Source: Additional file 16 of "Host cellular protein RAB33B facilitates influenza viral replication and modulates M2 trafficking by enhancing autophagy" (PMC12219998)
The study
The authors use canine influenza virus (CIV), an influenza A virus, to study how the viral M2 protein, host autophagy and RAB GTPases relate to each other in cultured cells. M2 is a viral membrane protein that works as a proton channel. Methods include transfection, infection, and fixed and live confocal imaging.

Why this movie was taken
It is live imaging of M2 alone, in a stable line made for the study. MDCK-TetOn-M2 cells (canine kidney line) carry a tetracycline-inducible construct for CIV M2 tagged with GFP; doxycycline was given for 48 h to switch it on. The caption mentions no virus infection and no other transfected protein. Cells are unfixed and imaged on a confocal laser scanning microscope. Single panel, one colour: green is M2-GFP. No marker for the plasma membrane, nucleus or any organelle is mentioned or visible as a second colour. Scale bar 10 µm. The file has 60 frames; the frame interval and total duration are not stated and no clock is printed. A companion movie shows HEK293FT cells.

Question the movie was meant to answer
Where is the M2-GFP signal in living cells, and does its distribution change over time?

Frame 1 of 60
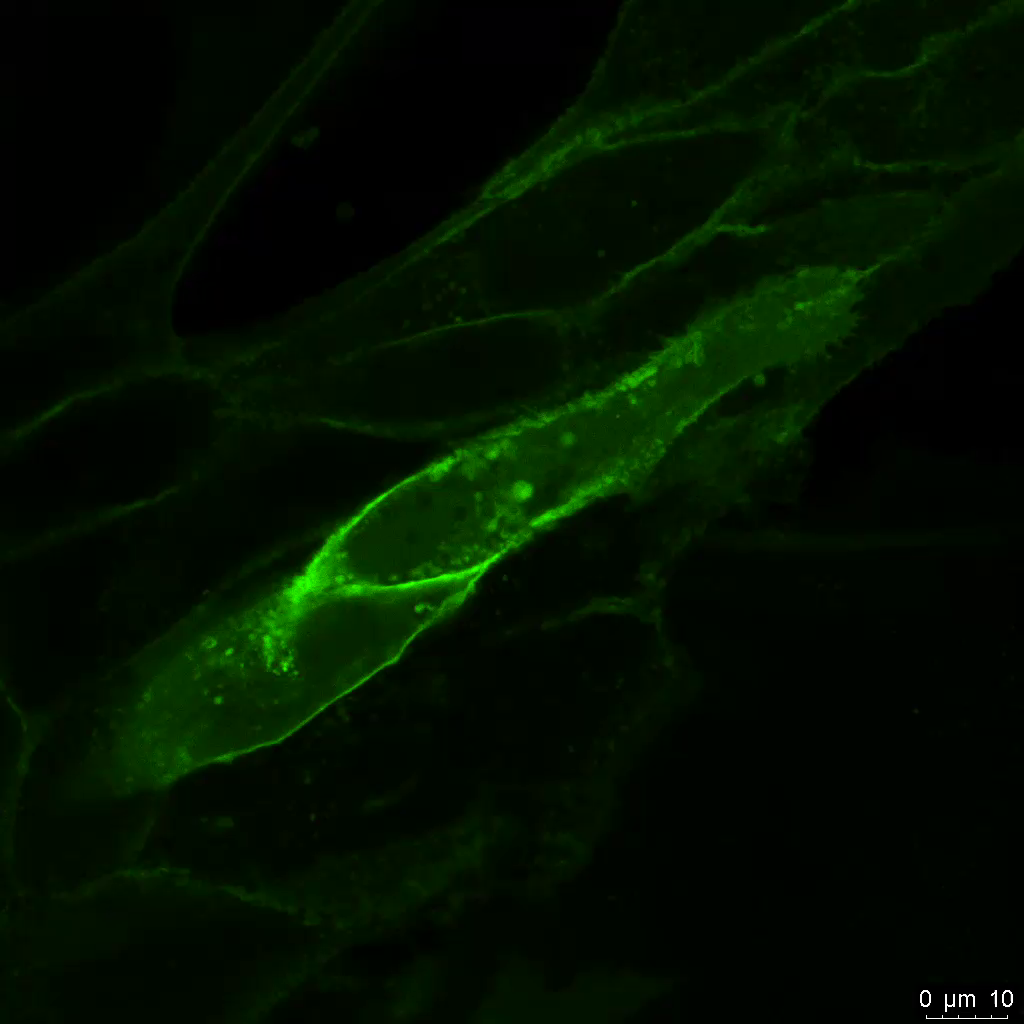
These canine kidney epithelial cells are making one influenza protein, M2, without the rest of the virus. M2 is a small tetrameric proton channel. From other work, it is inserted into the ER membrane and passes through the Golgi to the plasma membrane, where virions bud (PMC5165196). It also binds the autophagy protein LC3 and blocks autophagosome-lysosome fusion (PMC3991421). Here the GFP tag follows M2 alone, asking which membranes hold it and whether that distribution shifts.

After 48 h of doxycycline, two adjoining cells express M2-GFP strongly while their neighbours show only faint surface outlines and a few weak puncta, so expression is uneven even in a stable line. M2 has evidently reached the cell surface: it traces the cell edges, including fine spiky protrusions at one tip, and is strong where the two cells meet, probably because two membranes lie together there. A second pool sits inside, as puncta, small rings and a few bodies about 2 µm across, crowded beside the dim ovals that are probably nuclei. The rings suggest M2 in the limiting membranes of vesicles. These could be endosomes, lysosomes, Golgi-derived carriers or autophagic compartments; without a second marker I cannot tell. One frame also cannot show whether they are moving outward, inward or neither.

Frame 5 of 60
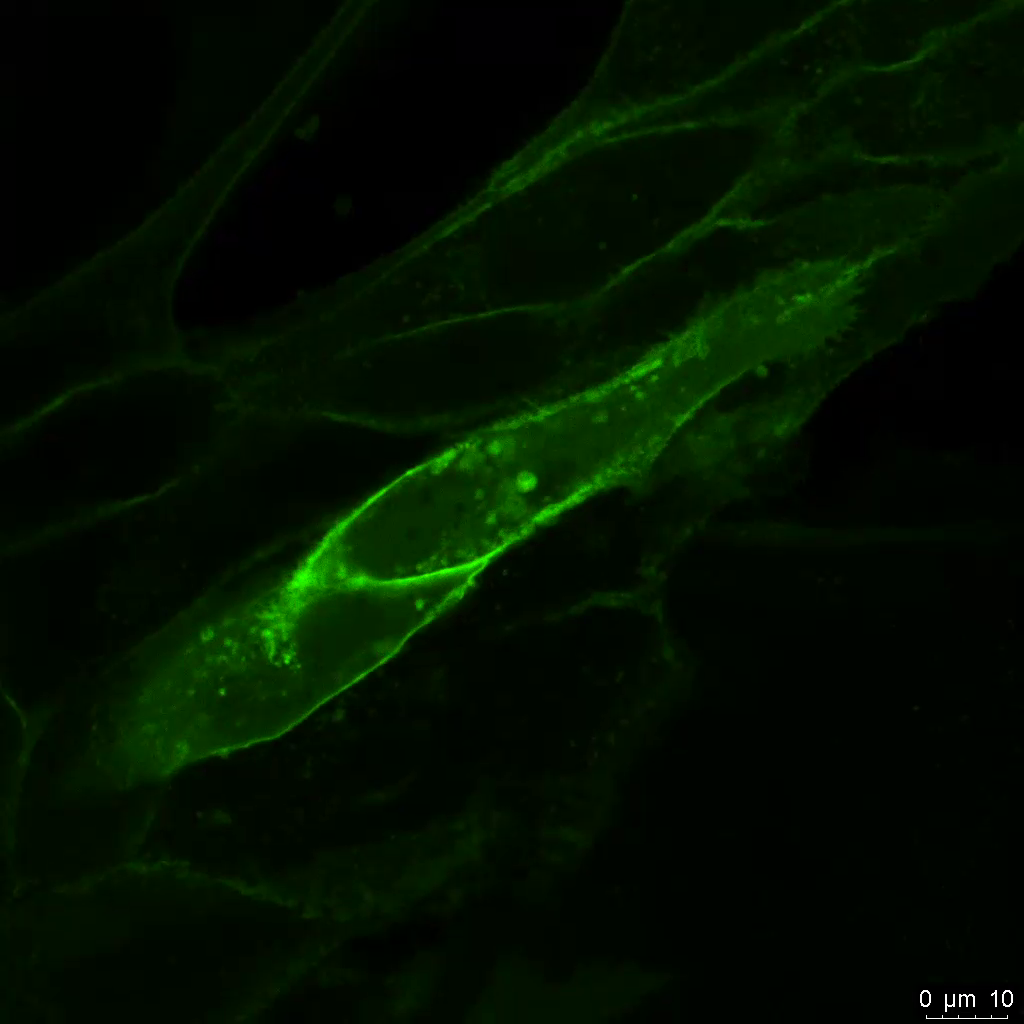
M2's overall distribution holds, with strong signal at the cell surface and the shared border, while part of the internal pool moves. In the upper bright cell, a round M2-positive body beyond the nucleus travels about 4 µm along the cell's long arm between frames 1 and 4, then halts. Directed movement of this kind would fit a carrier pulled along a microtubule, but without a frame interval I cannot give its speed. Other small puncta near the arm's margin, already there at the start, stay where they are.

The largest body, beside the nucleus, also barely moves once the small whole-field drift is discounted; large late endosomal, lysosomal or autophagic bodies are often less mobile, though its identity remains open. In the lower cell, a hooked structure close to the plasma membrane sends a thin tail that reaches the membrane in frames 2 and 3, then loses the tail and becomes compact. This could be a tubule touching the surface and retracting, or leaving focus. Neither structure is seen to fuse with the surface, so the journey along the arm is not evidence of delivery.

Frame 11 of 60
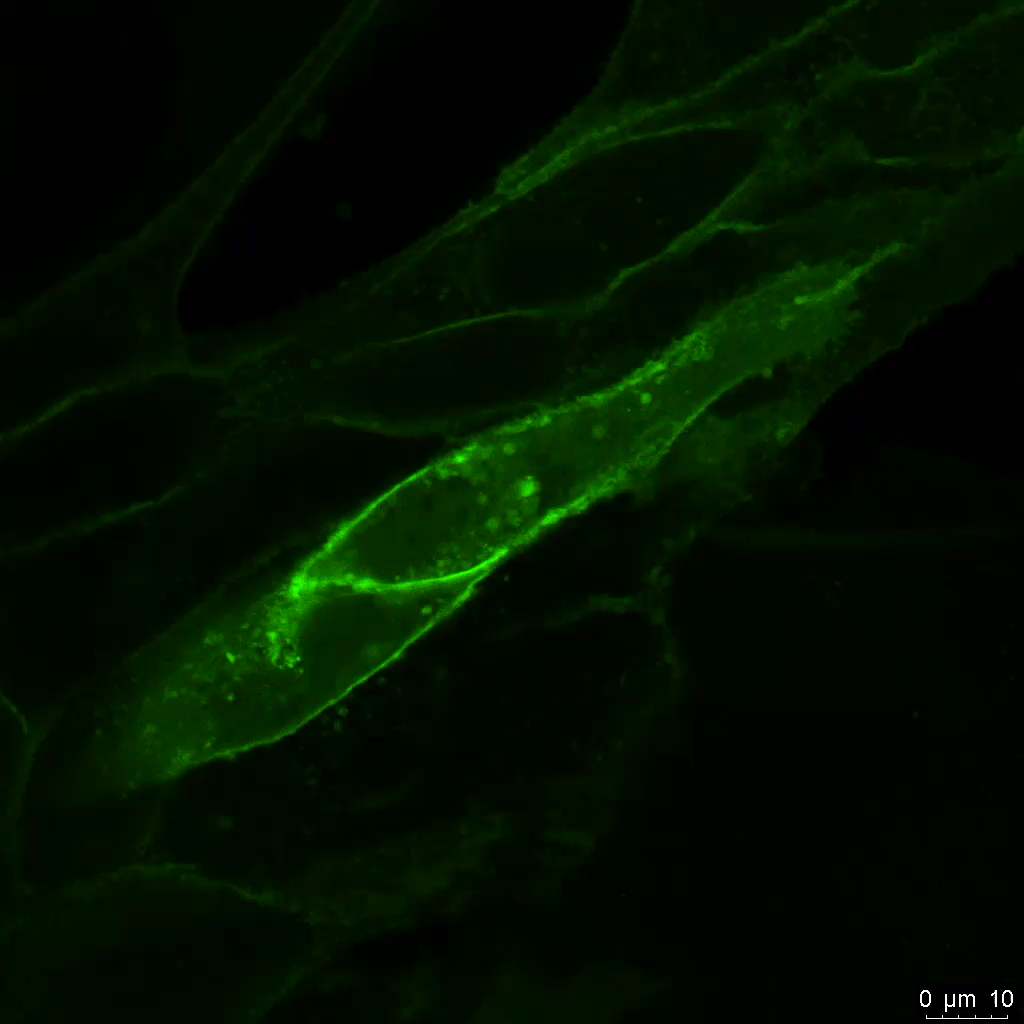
M2 remains mostly at the cell surface and shared border, while the internal pool reorganises locally with no net shift outward. In the upper cell's arm, the body that had travelled outward keeps its position at first, fades almost to nothing, then reappears close by at frame 11. A carrier that has paused, perhaps on its track, and slipped briefly above or below the optical section would behave this way. A second body, nearer the arm's margin, is a different compartment: it has not moved since the start, and grows steadily brighter. It could be gaining M2 or coming into focus.

The largest body also stays beside the nucleus, but a smaller M2-positive body sits against it and its outline becomes irregular. That could be docking of two endosomal or autophagic compartments, or chance overlap; I see no clear fusion. In the lower cell, the hooked structure lengthens again, then becomes a compact spot with a small companion, so its earlier shortening was not a lasting retraction. The thinner bright zone where the cells meet may reflect a slight focus change, not M2 loss.

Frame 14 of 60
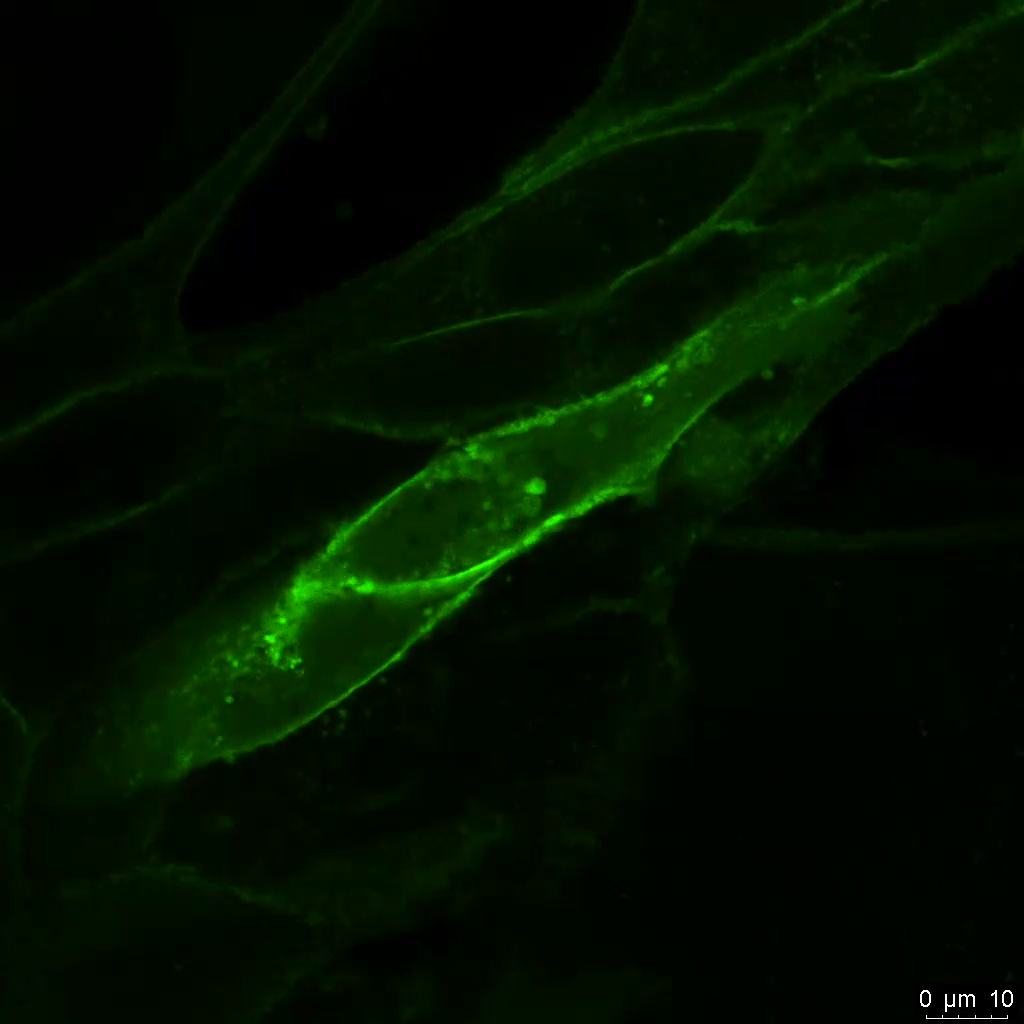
M2 stays at the cell surface and shared border; the clearest changes are local, among internal compartments. In the upper cell's arm, the body that had travelled outward is still paused but becomes dim. The stationary body nearer the margin holds its position and goes on brightening, with a small elongated M2-positive compartment between it and the cell edge. That neighbour has been there since the start, so the pair is a standing group, not a fresh arrival, and the two have not fused. The largest body becomes rounder and its smaller neighbour less distinct, which could mean merging, separation or movement out of focus, so the docking idea remains unproven.

In the lower cell, the ring-and-puncta cluster beside the nucleus becomes brighter and more compact, perhaps as endosomal or Golgi-derived membranes gather there.

The upper cell's spiky arm margin dims as its lower edge sharpens into a concave curve with a pointed corner. That resembles retraction between adhesions, but the section may simply have risen above the thin, attached base. Fading there therefore does not demonstrate M2 loss.

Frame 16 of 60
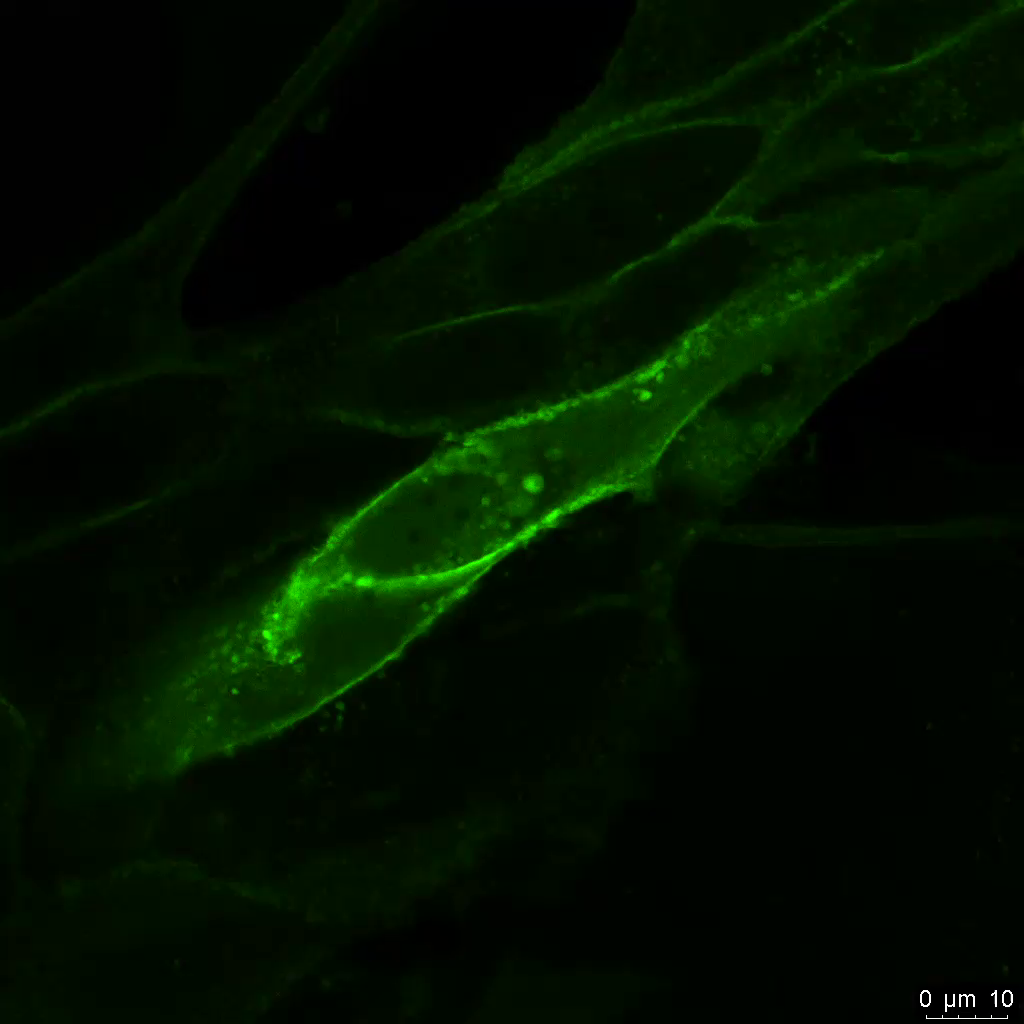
M2-positive membrane now travels inward as well as outward. In the upper cell's arm, the body that had paused there becomes a faint, stretched patch at frame 15 and is a rounded body close to the perinuclear vesicles at frame 16, about 6 µm back toward the nucleus. A jump this long and directed fits pulling along a microtubule, probably by a minus-end motor such as dynein, although the motor and track are not labelled. Matching by eye leaves some doubt, but no other body of this kind is left in the arm. In other work, influenza ribonucleoprotein vesicles also move along microtubules intermittently and in both directions (PMC3120830).

The largest body, beside the nucleus, is irregular at first and ends as a smooth sphere, with several dimmer vesicles below it, so any fusion with a neighbour is still unproven. The stationary body near the arm's margin stays put.

The edges of both cells look more beaded. This could be surface folds or microvilli, or vesicles beneath the membrane. Because many faint vesicles sharpen together, a slight focus change is the likelier cause than a burst of trafficking.

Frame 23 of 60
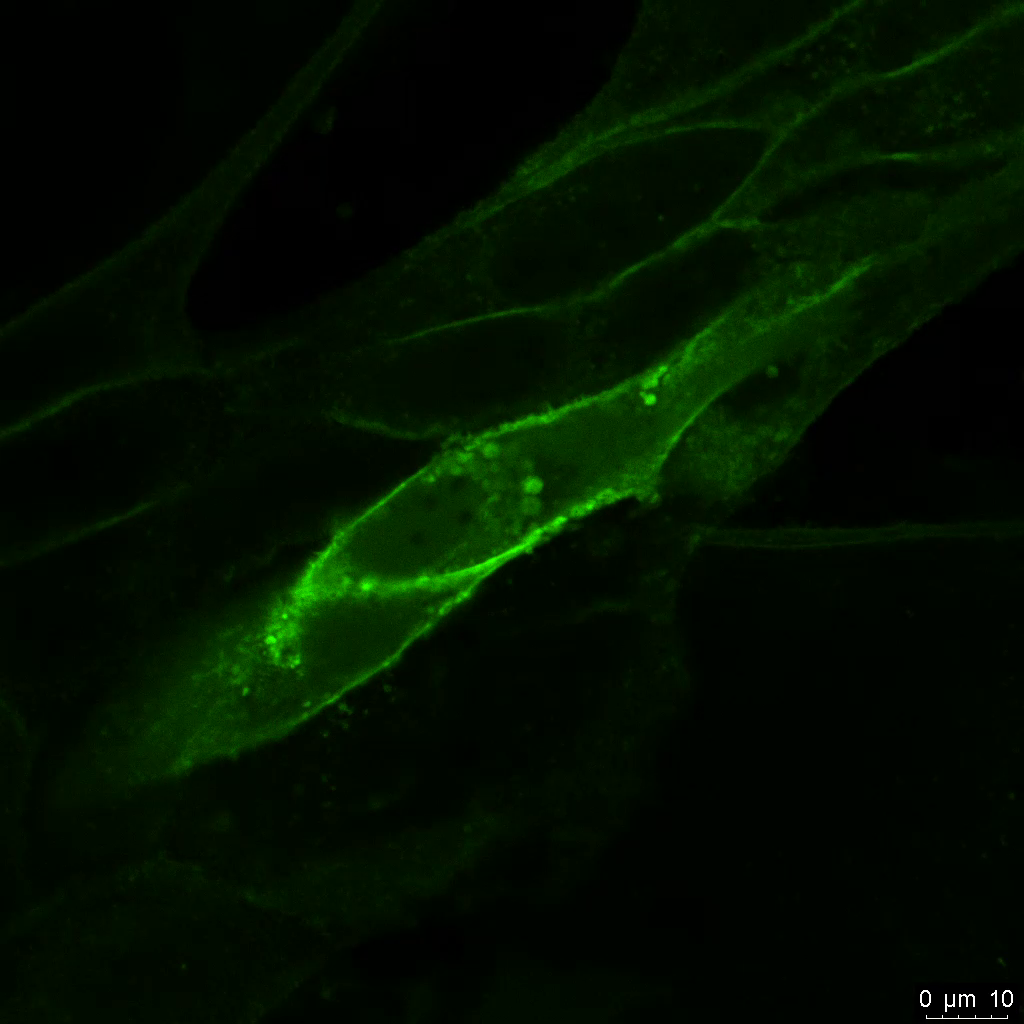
M2-positive vesicles now gather beside the upper cell's nucleus, and one of them is seen to come in. The body that had run back along the arm keeps going, more slowly, for about another 3 µm, until by frame 21 it lies just above the largest body. Inward transport therefore supplies at least part of the perinuclear crowd, as expected for endosomal, lysosomal or autophagic membranes. The newcomer and the largest body touch or overlap without clearly merging. Several dimmer, rounded compartments become distinct around them, one just below, while the largest body stays almost in place.

At the shared border, a bright compartment brightens to a peak near frame 19 and looks partly ring-shaped by frame 22. It could be a vesicle lying against the paired membranes or a fold of them.

In the arm, the stationary body has moved only with the whole-field drift, and smaller compartments sit with it toward the margin. They could share a track or a tether. The beading along the arm fades, which favours the focus explanation. Small dark spots persist inside the upper cell's dim oval; they are probably nucleoli, supporting its reading as the nucleus.

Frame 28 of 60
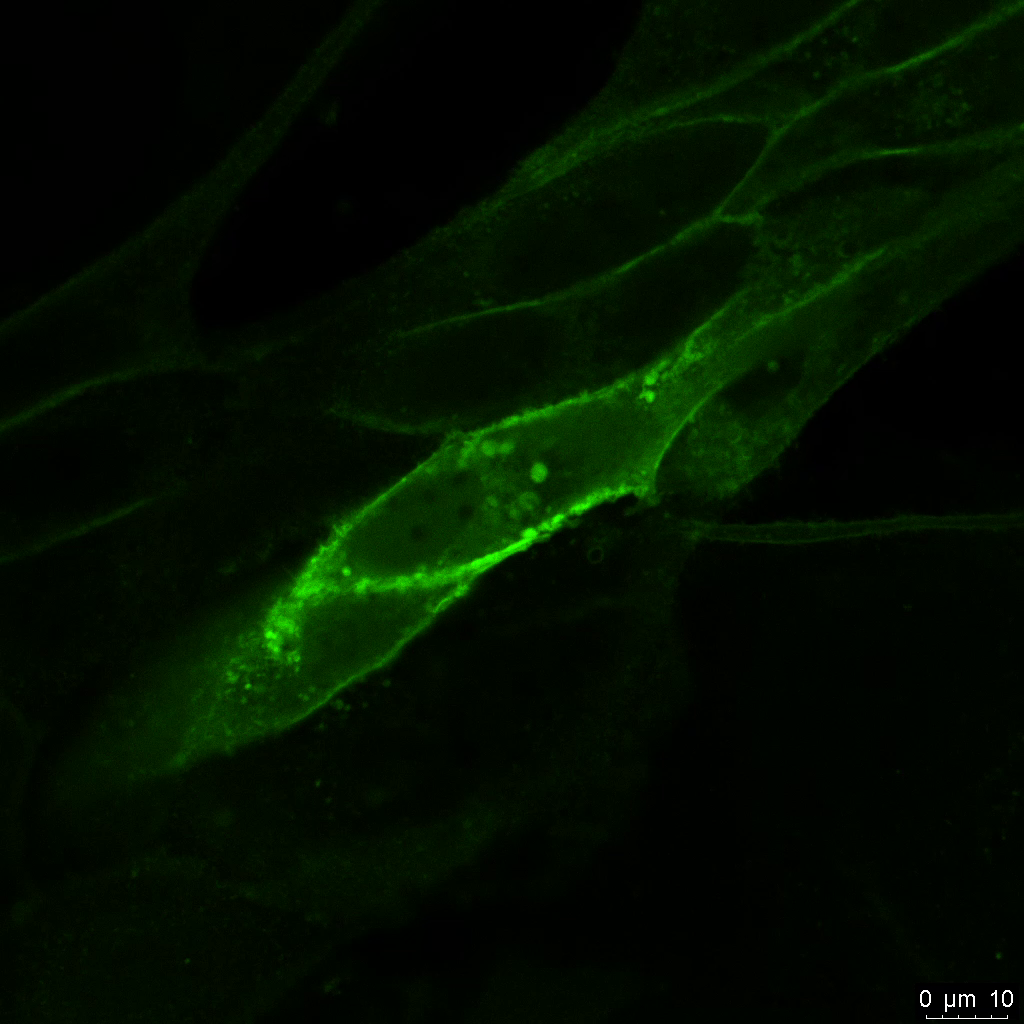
M2 keeps its surface and internal pools, and the vesicles beside the upper cell's nucleus now move apart. The largest body changes from lobed to a smooth sphere and shifts about 1 µm relative to the nucleus, toward the arm. The dimmer compartment below it stays nearly in place, so the gap between their centres widens from about 2.4 to 3.7 µm. Both remain visible, which argues against fusion of this pair. The dimmer one now shows a brighter rim, as expected if M2 lies in its limiting membrane, while the largest looks filled, perhaps because it holds internal membranes. The body that came in along the arm parts from the largest body and fades near the upper margin, so that contact did not end in a visible fusion either.

At the shared border, the bright compartment loses its round shape and becomes an elongated patch. It may have flattened into or fused with the paired membranes, or tilted out of focus; the frames cannot decide. A small punctum just inside the border becomes distinct, but it was already nearby, so it need not be newly internalised. A faint ring about 2 µm across also appears outside the bright pair, in a dim neighbour or as shed membrane. The stationary body in the arm has not moved.

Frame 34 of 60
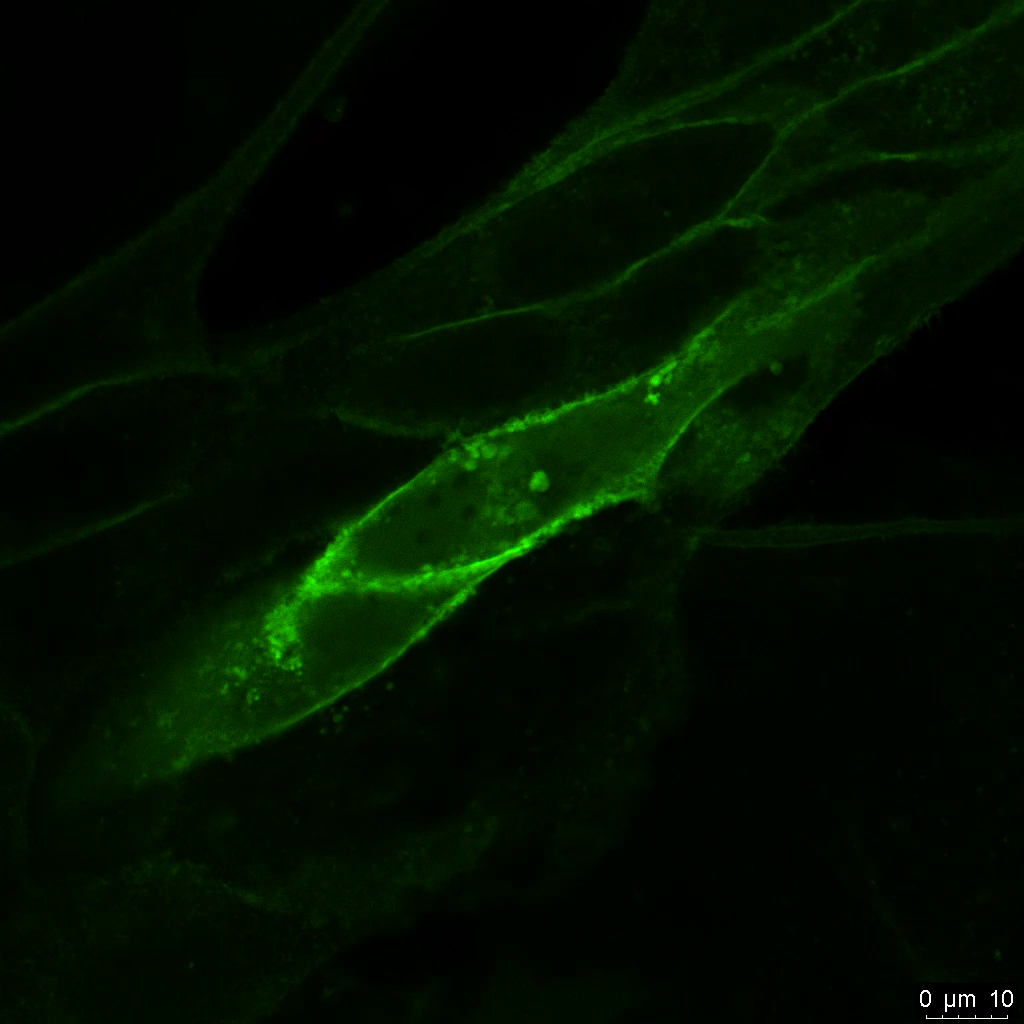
M2 keeps its surface and internal pools, and the compartments beside the upper cell's nucleus rearrange without a net move outward. After field drift is discounted, the largest body shifts about 0.7 µm, and the dimmer compartment below it shifts similarly, so their gap stays nearly constant. The earlier separation has not continued; the two may be carried by the same local cytoplasmic movement. The largest body again alternates between smooth and lobed, perhaps through brief contact with a small vesicle or by changing shape.

Several M2-positive compartments now crowd just inside the cell's upper margin. This could be a docking or recycling site, but none visibly fuses with the plasma membrane. The arm's small group has not moved.

The punctum near the shared border dims but stays, and a second small one appears beside it. Outside the bright pair, a second faint ring appears next to the first, then the first one blurs. Low-expressing or shed membrane therefore also holds M2 in vesicle-like outlines. M2 signal also fills in around the concave edge and its pointed corner. Slight spreading is possible, but changed focus could explain it, and weakens the earlier retraction reading.

